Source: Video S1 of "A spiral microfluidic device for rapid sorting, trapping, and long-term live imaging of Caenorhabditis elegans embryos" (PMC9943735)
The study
The authors build a transparent PDMS-on-glass device with one spiral channel (1.6 mm wide, 53 µm high) and 20 small side cavities along its outer wall, meant for handling and imaging embryos under controlled fluid conditions.

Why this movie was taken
It is part of the basic test of the device. A mixed population of embryos, L1 larvae, L4 larvae and adults, washed off agar plates in M9 buffer, is pumped through the channel by syringe. The paper's loading tests used 1 mL/min; the flow rate and strain for this movie are not stated. View is transmitted light, greyscale, with no fluorescent marker. After a title card, a single view shows part of the channel; in the last frame the wall carrying a side cavity (the outer wall) is at right and a short piece of another line is at lower left. The printed clock reads 00:00:08:24 at the end; the unit of its last field is not stated. No scale bar is visible in the supplied frames.

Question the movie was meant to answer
Where across the channel do animals of different stages travel, and what happens to them near a side cavity?

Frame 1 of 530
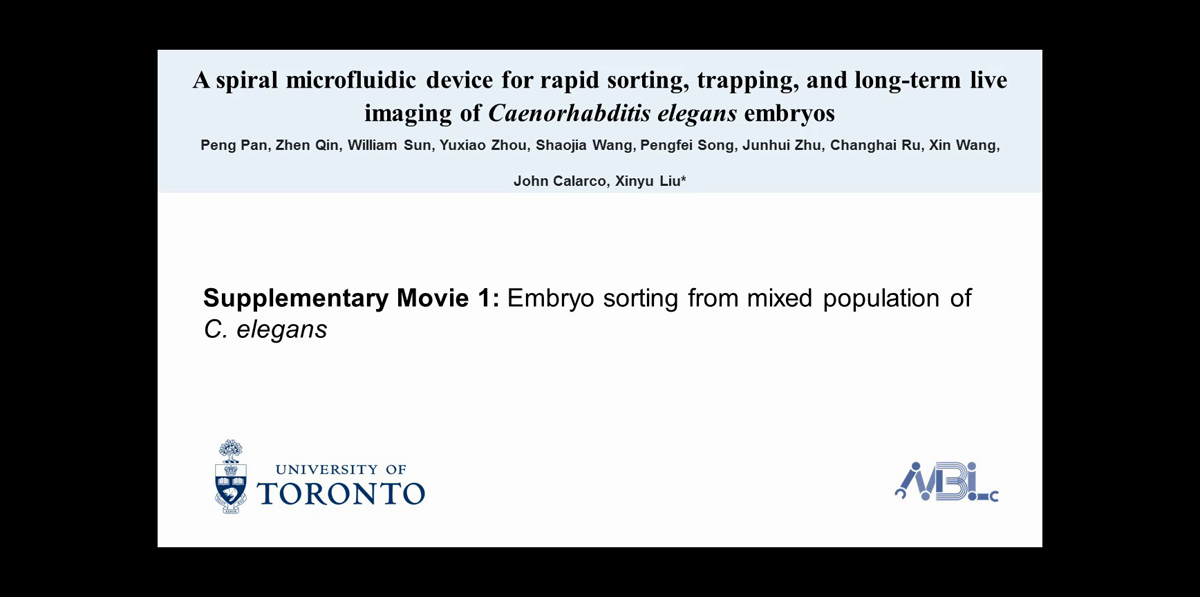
The system is a mixed-age *C. elegans* population carried in M9 buffer, and its stages differ in size, stiffness and ability to move. From other work, an embryo is an ovoid about 50 µm long and 30 µm wide, sealed in a stiff, chitin-containing eggshell, and it cannot propel itself. L1 larvae are slender, roughly 250 µm long and about 15 µm wide. L4s and adults are flexible, muscular cylinders reaching about 1 mm, and a gravid adult can be as wide as, or wider than, the 53 µm channel height, so the roof and floor may squeeze it.

At the 1 mL/min used in the paper's loading tests, mean flow would be about 0.2 m/s, hundreds of times faster than a worm swims. If this movie used a similar rate, position should depend mainly on body size, shape and deformability, with thrashing adding little. In a curved channel, inertial lift, secondary (Dean) flow and wall contact could shift stages sideways by different amounts. The experiment asks whether embryos travel near the outer wall, where side cavities could catch them, while longer animals pass by.

No animals are visible yet: this frame is a title card announcing embryo sorting from a mixed population, so neither sorting nor capture can be judged.

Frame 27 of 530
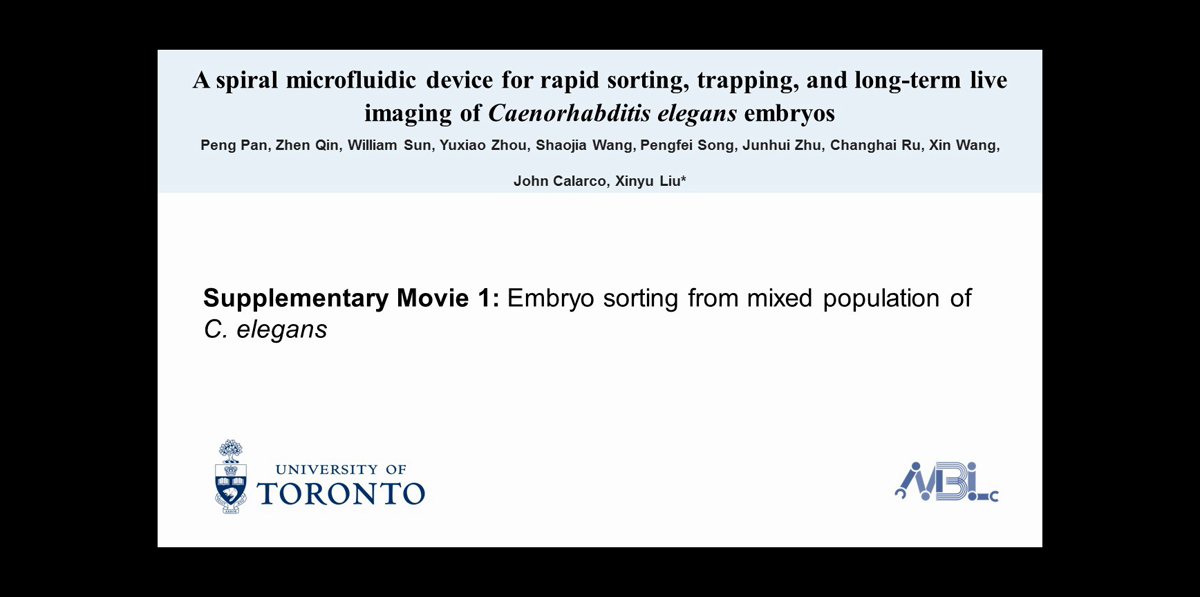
The worms and embryos are still out of view: the title card is unchanged through frame 27, so this interval gives no evidence about where any stage travels or whether a cavity holds an embryo. The unchanged card reflects editing of the movie, not a pause in the flow or in the animals.

When the channel appears, the useful test will be whether rigid, ovoid embryos keep to the outer wall while the longer, bendable larvae and adults follow other paths. An embryo near that wall would show only its position in the stream; capture would require it to enter a cavity and stay there while other animals keep moving past.

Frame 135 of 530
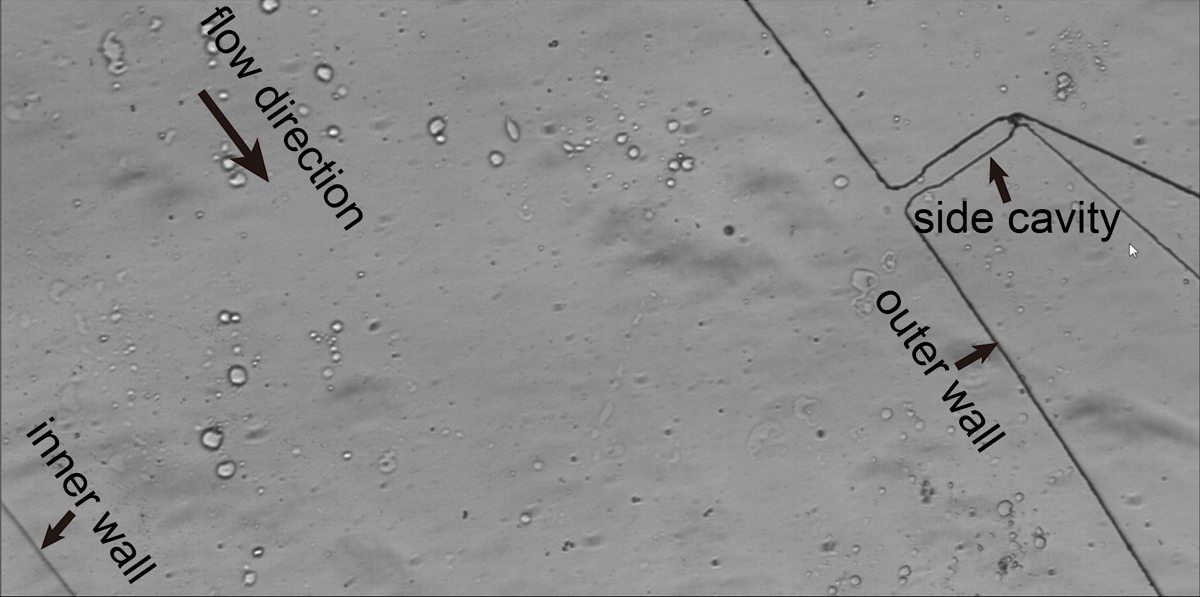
No larva or adult can be recognised in the channel yet, so this frame sets out the route the animals must take. M9 runs along the channel between the labelled inner and outer walls. If that gap is the full 1.6 mm width, an L1 would span roughly one-sixth of it and an adult more than half, yet no such body is visible. The embryos cannot be identified either: a few round or oval objects are near embryo size, but one frame cannot show whether they are drifting. Similar specks and dark smears lie beyond the outer wall, so many are probably dirt on the device.

The side cavity branches off almost at right angles to the flow, through a mouth that looks only about an embryo wide. An embryo hugging the outer wall might be drawn in if some fluid leaves there, whereas a long worm would have to bend sharply. No entry or capture is seen.

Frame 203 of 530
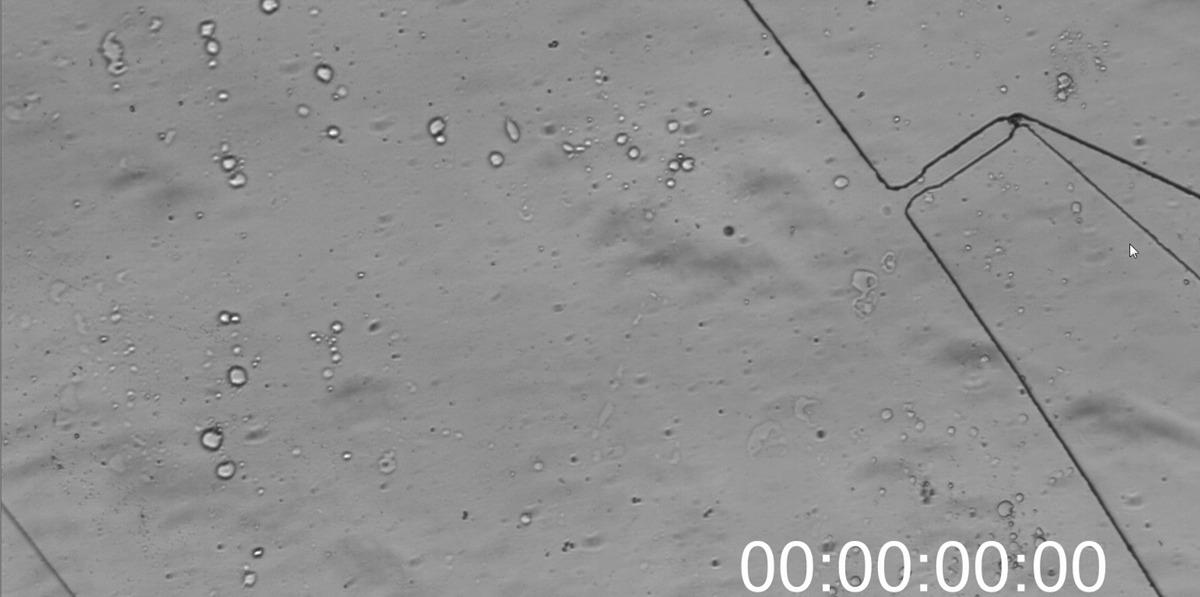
No animal has visibly travelled or entered the side cavity: the channel is still free of recognisable larvae or adults, whose long bodies would be hard to miss at this scale unless flow swept them through between the frames shown. The printed clock reads zero, so the labelled view was probably a held opening image, and its stillness says nothing about flow speed or worm behaviour.

The round and oval objects near embryo size, including those near the cavity mouth, keep exactly the same positions. If this is a held image, drifting embryos would look just as fixed as dirt, so this match cannot yet separate them. Once the clock runs, an embryo suspended in M9 should move downstream, whereas anything that stays put is probably debris or droplets stuck to the device, or an embryo adhering to a channel surface. Similar specks outside the channel make debris the likelier explanation for most of them.

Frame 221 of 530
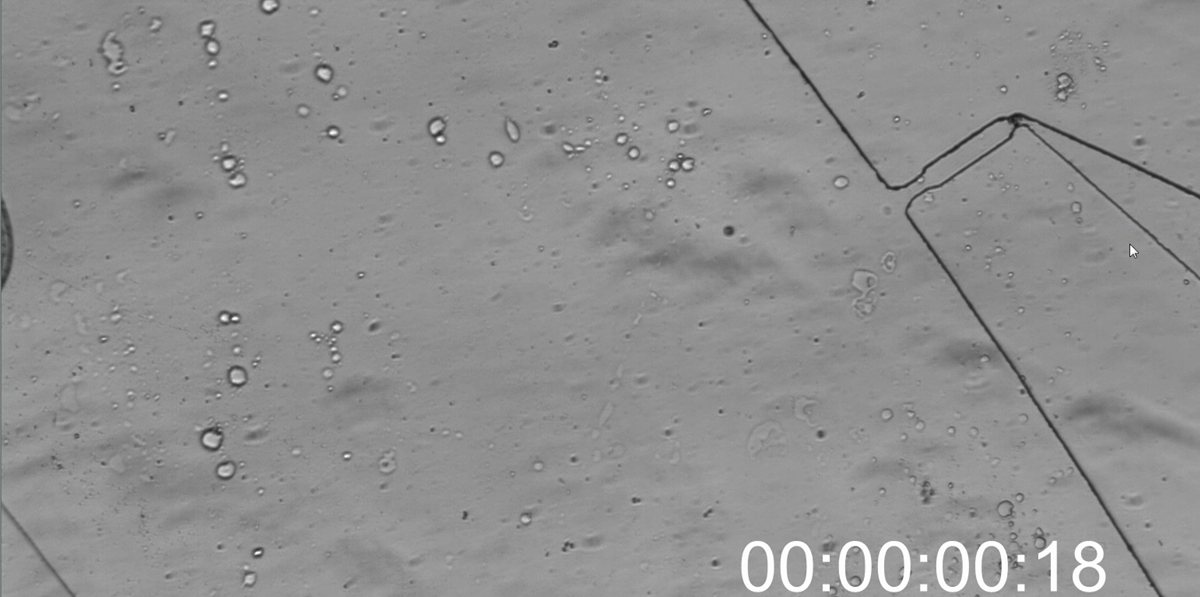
The first animal is probably entering the channel: a dark, curved body edge appears between frames 218 and 221, nearer the inner wall than the outer. If the gap between the walls is the full 1.6 mm, the visible arc is over 100 µm long, too large for an embryo. Its smooth bend, dark border and paler interior fit a fold in the flexible body of an L4 or adult, although an air bubble could look similar. A worm can fold this way by its own muscle bending or because flow pushes unevenly along its length; one glimpse cannot tell which, nor give a speed.

The clock is now running, yet the round and oval objects stay fixed even as this body arrives. They are therefore mostly stuck to a surface, as debris or droplets, rather than embryos drifting in M9, though an adhering embryo remains possible. Nothing has entered the side cavity.

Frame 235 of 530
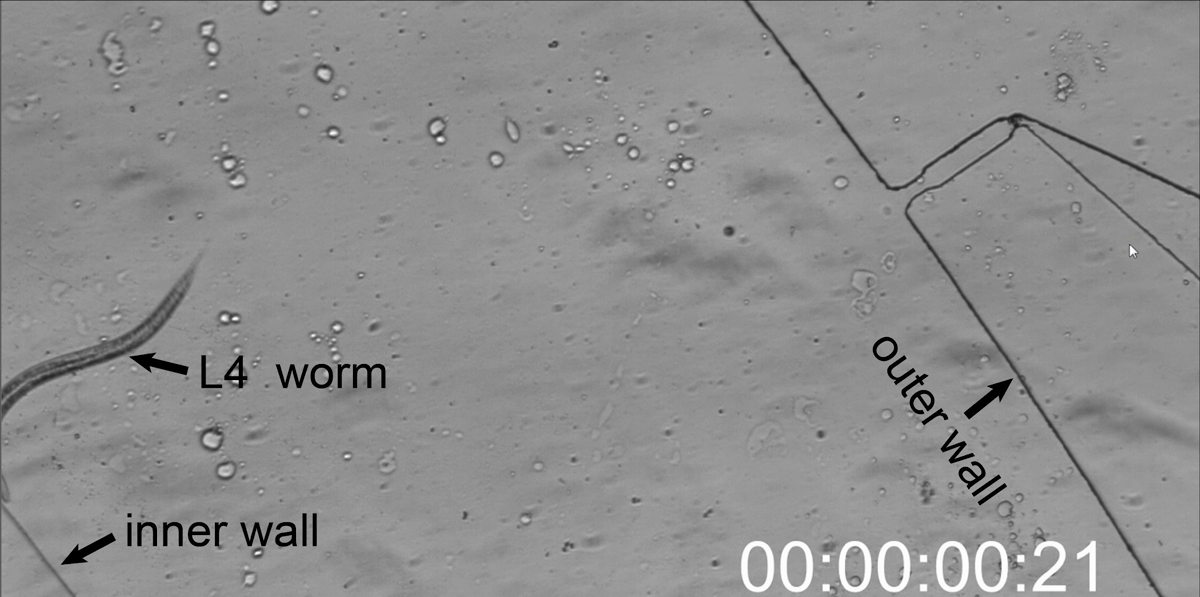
The flow is carrying an L4 downstream with its body slanted across the inner third of the channel, so the curved edge in the earlier note was a worm and not a bubble. If the channel is 1.6 mm wide here, about 0.45 mm of slender body is visible, which fits the L4 label. The finely tapered end is probably the tail.

Between clock counts 20 and 21, that end shifts about 0.2 mm roughly parallel to the walls. If one count is a video frame (about 1/25 s), the speed is several mm/s, much faster than swimming but well below the 0.2 m/s estimate. The body also opens from a sharp hook into a gentler S, through uneven drag, muscle bending or both.

The clock then holds at 21, so the worm's later stillness is a paused image. A small oval outline also appears beside the inner wall; it could be an embryo or part of a worm. Nothing has reached the cavity.

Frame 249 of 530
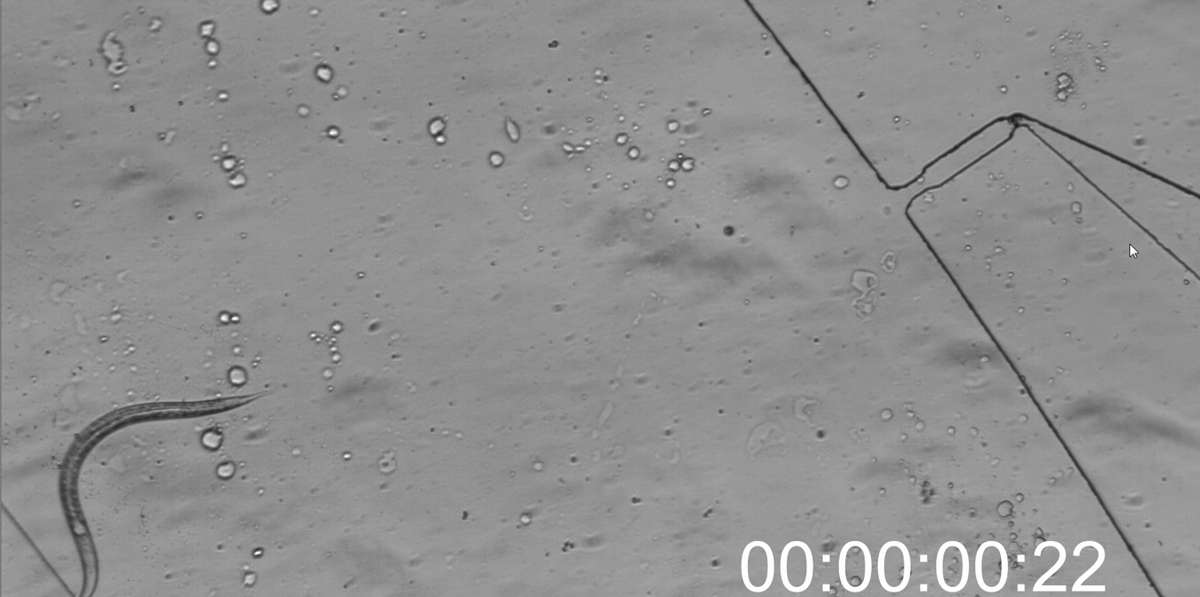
The flow keeps carrying the L4 along the inner third of the channel. Its tail tip moves about 0.27 mm, almost parallel to the walls and slightly inward, but over two image steps: the first image after the pause still prints 21 although the worm has already moved. If each step is one video frame, the speed is about 3–4 mm/s, slightly below the earlier estimate.

The gentle S has become a strong bend: the front half slopes toward the inner wall while the tail swings toward the mid-channel. Swimming muscles normally take about a quarter-second per half-stroke, so so rapid a change, within about 0.08 s, probably owes much to flow. In so shallow a channel, speed falls steeply only close to a side wall, so drag or contact there could slow the front while the rest is swept on.

About 0.64 mm of body is now visible. The oval outline seen earlier beside the inner wall was this worm's head, which the first image after the pause shows hooked beside that wall, rather than an embryo. The cavity remains unvisited.

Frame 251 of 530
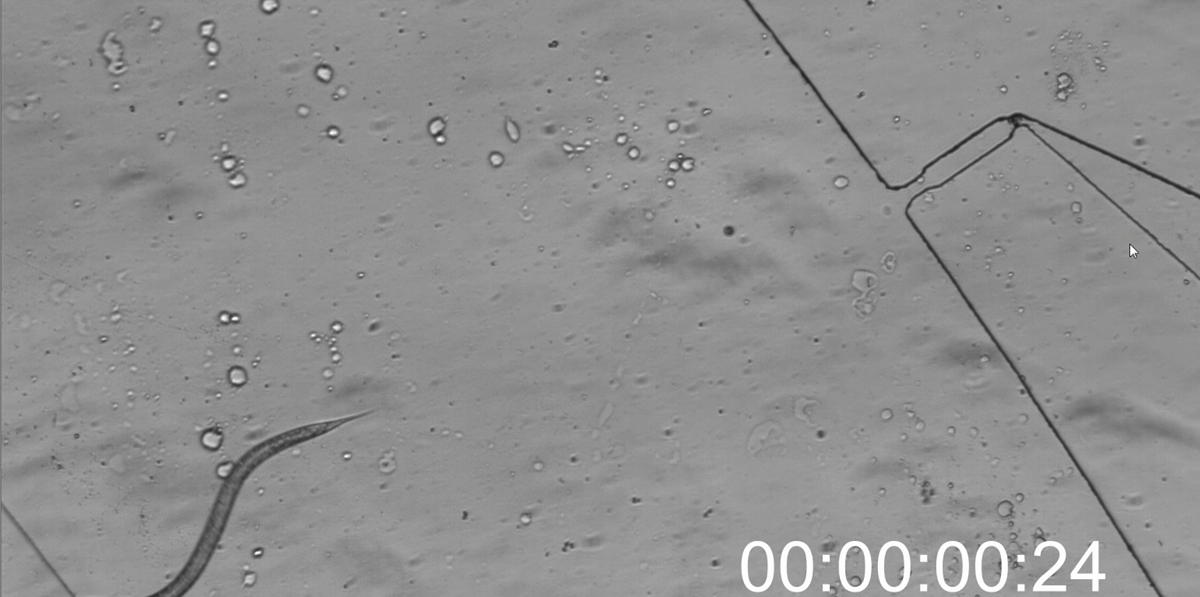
The L4 is unfolding as the flow carries it onward, and it is drifting off the inner-wall side. Between clock counts 22 and 24 its mid-body travels about 0.25 mm downstream, against about 0.14 mm for the tail tip, so the strong bend opens into a shallow curve. Both regions shift roughly 0.1 mm outward, and the tail tip reaches nearly 40% of the way across. The inner third is therefore not a fixed lane for this worm.

The tail moves more slowly than before, so the body is not riding one steady streamline. Probably its front has come away from the slow fluid beside the inner wall and is pulling the rest along, although the head is now out of view. Muscle relaxation could contribute to the straightening.

The worm slides across a stuck oval object without moving it, so that object probably lies on another surface and is unlikely to be a drifting embryo. The cavity remains unvisited.

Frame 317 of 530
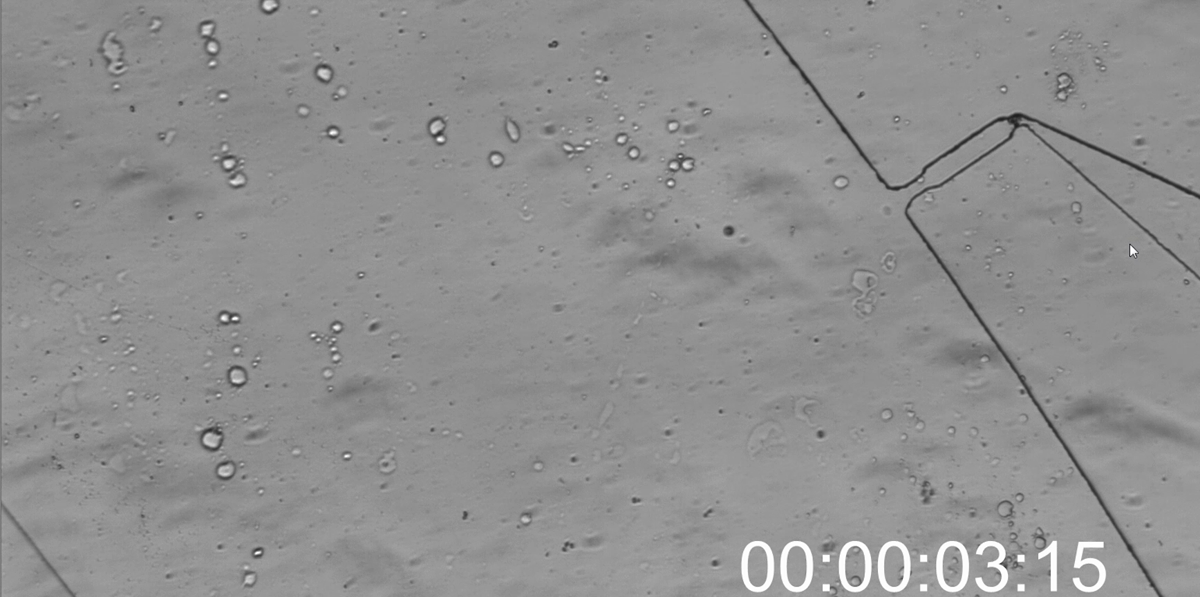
The L4 has been carried out past the inner-wall side, and the stream itself then turns back. The worm is gone by 1:04 on the clock, about five counts after the last note, with no sign of lodging or swimming back. The stuck oval it slid across stays in place, which further supports debris or droplets over drifting embryos.

Tiny dark specks suspended in the M9 act as tracers. One follows the L4 downstream at roughly 1.9 mm/s, if the channel is 1.6 mm wide here, until 1:10. Near 2:01 another slows, stops and starts back within a few counts. From 2:14 to 3:10 a third runs upstream through the whole view at about 1.7 mm/s. The smooth turn looks like a real change in drive, such as the syringe being eased back, rather than a cut in the film.

The empty spell therefore says little about loading or sorting, because animals waiting upstream were being pushed away from this stretch, and an animal in the channel could pass the same place more than once.

The clock rolls over at 25 counts per second, so one count is a twenty-fifth of a second, though slowed playback cannot be excluded. The L4's steps were then at most about 4–5 mm/s. The cavity has no visible occupant, so embryo capture remains untested.

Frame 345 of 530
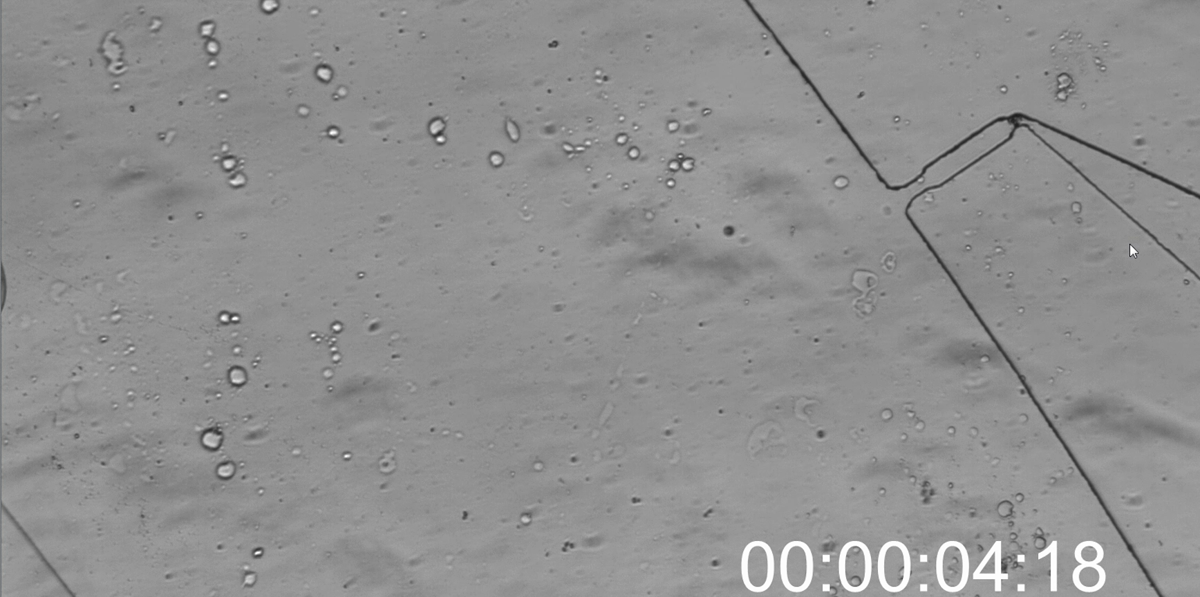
Forward flow has returned and is bringing in what is probably a second animal. A suspended speck enters from upstream at 4:01 and crosses more than 1 mm of the channel by 4:18, at about 1.6 mm/s if the channel is 1.6 mm wide here, slowing to about 1.2 mm/s at the end. It also drifts outward, from about 37% to 45% of the way across. A speck this small has little inertia, so it probably marks the path of the fluid: the stream here heads slightly toward the outer wall, perhaps because some leaves on that side.

A dark, bowed edge appears about 15% of the way across from the inner wall at 4:17. The visible arc is about 100 µm long, too large for a single 50 µm embryo. It resembles the bend that announced the L4, so it is probably a worm arriving with its body looped, although a bubble is still possible. Its stage cannot be judged yet. Its arrival follows the restart of forward flow, so the gap before it need not mean sparse loading.

Its entry position says little about sorting: the edge of view where it appears cuts across only the inner third of the channel. No animal has approached the side cavity, and the stuck round objects remain fixed.

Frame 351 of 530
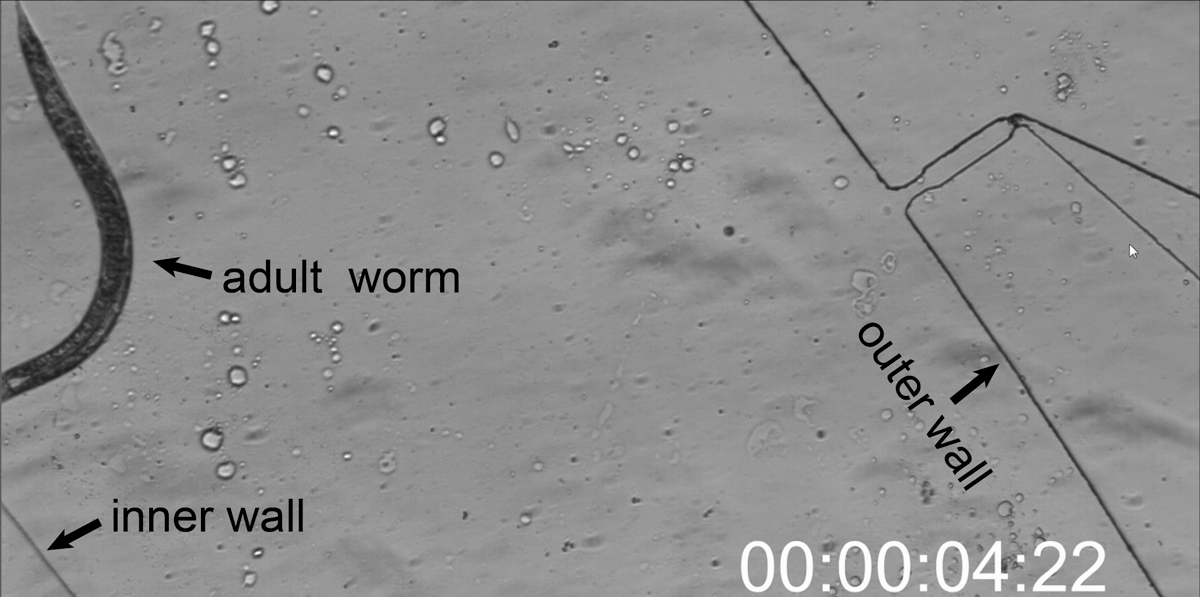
The second animal is an adult, which rules out the bubble, and the flow is carrying it into the inner third of the channel. Nearly 1 mm of body comes into view by clock 4:23, and its width, 50 µm or slightly more, about matches the 53 µm channel height, so roof and floor may rub against it. Its bend advances at most about 85 µm per count (2 mm/s), although a bend can shift without the body moving equally. The suspended speck had just slowed to about 1.2 mm/s in mid-channel, so the worm is not obviously lagging behind the fluid.

The blunt, pale end that leads is probably the head with its translucent pharynx; the granular gut and gonad darken the midbody, and the fine tail trails. Between 4:22 and 4:23 the head swings downstream to within a body width of the inner wall, opening the bend. That is quick for muscle alone, so uneven drag probably contributes.

The current image returns to 4:22, so the worm did not curl again. This adult is far from the cavity, but two worms, both entering through the inner third, cannot establish a preferred path.

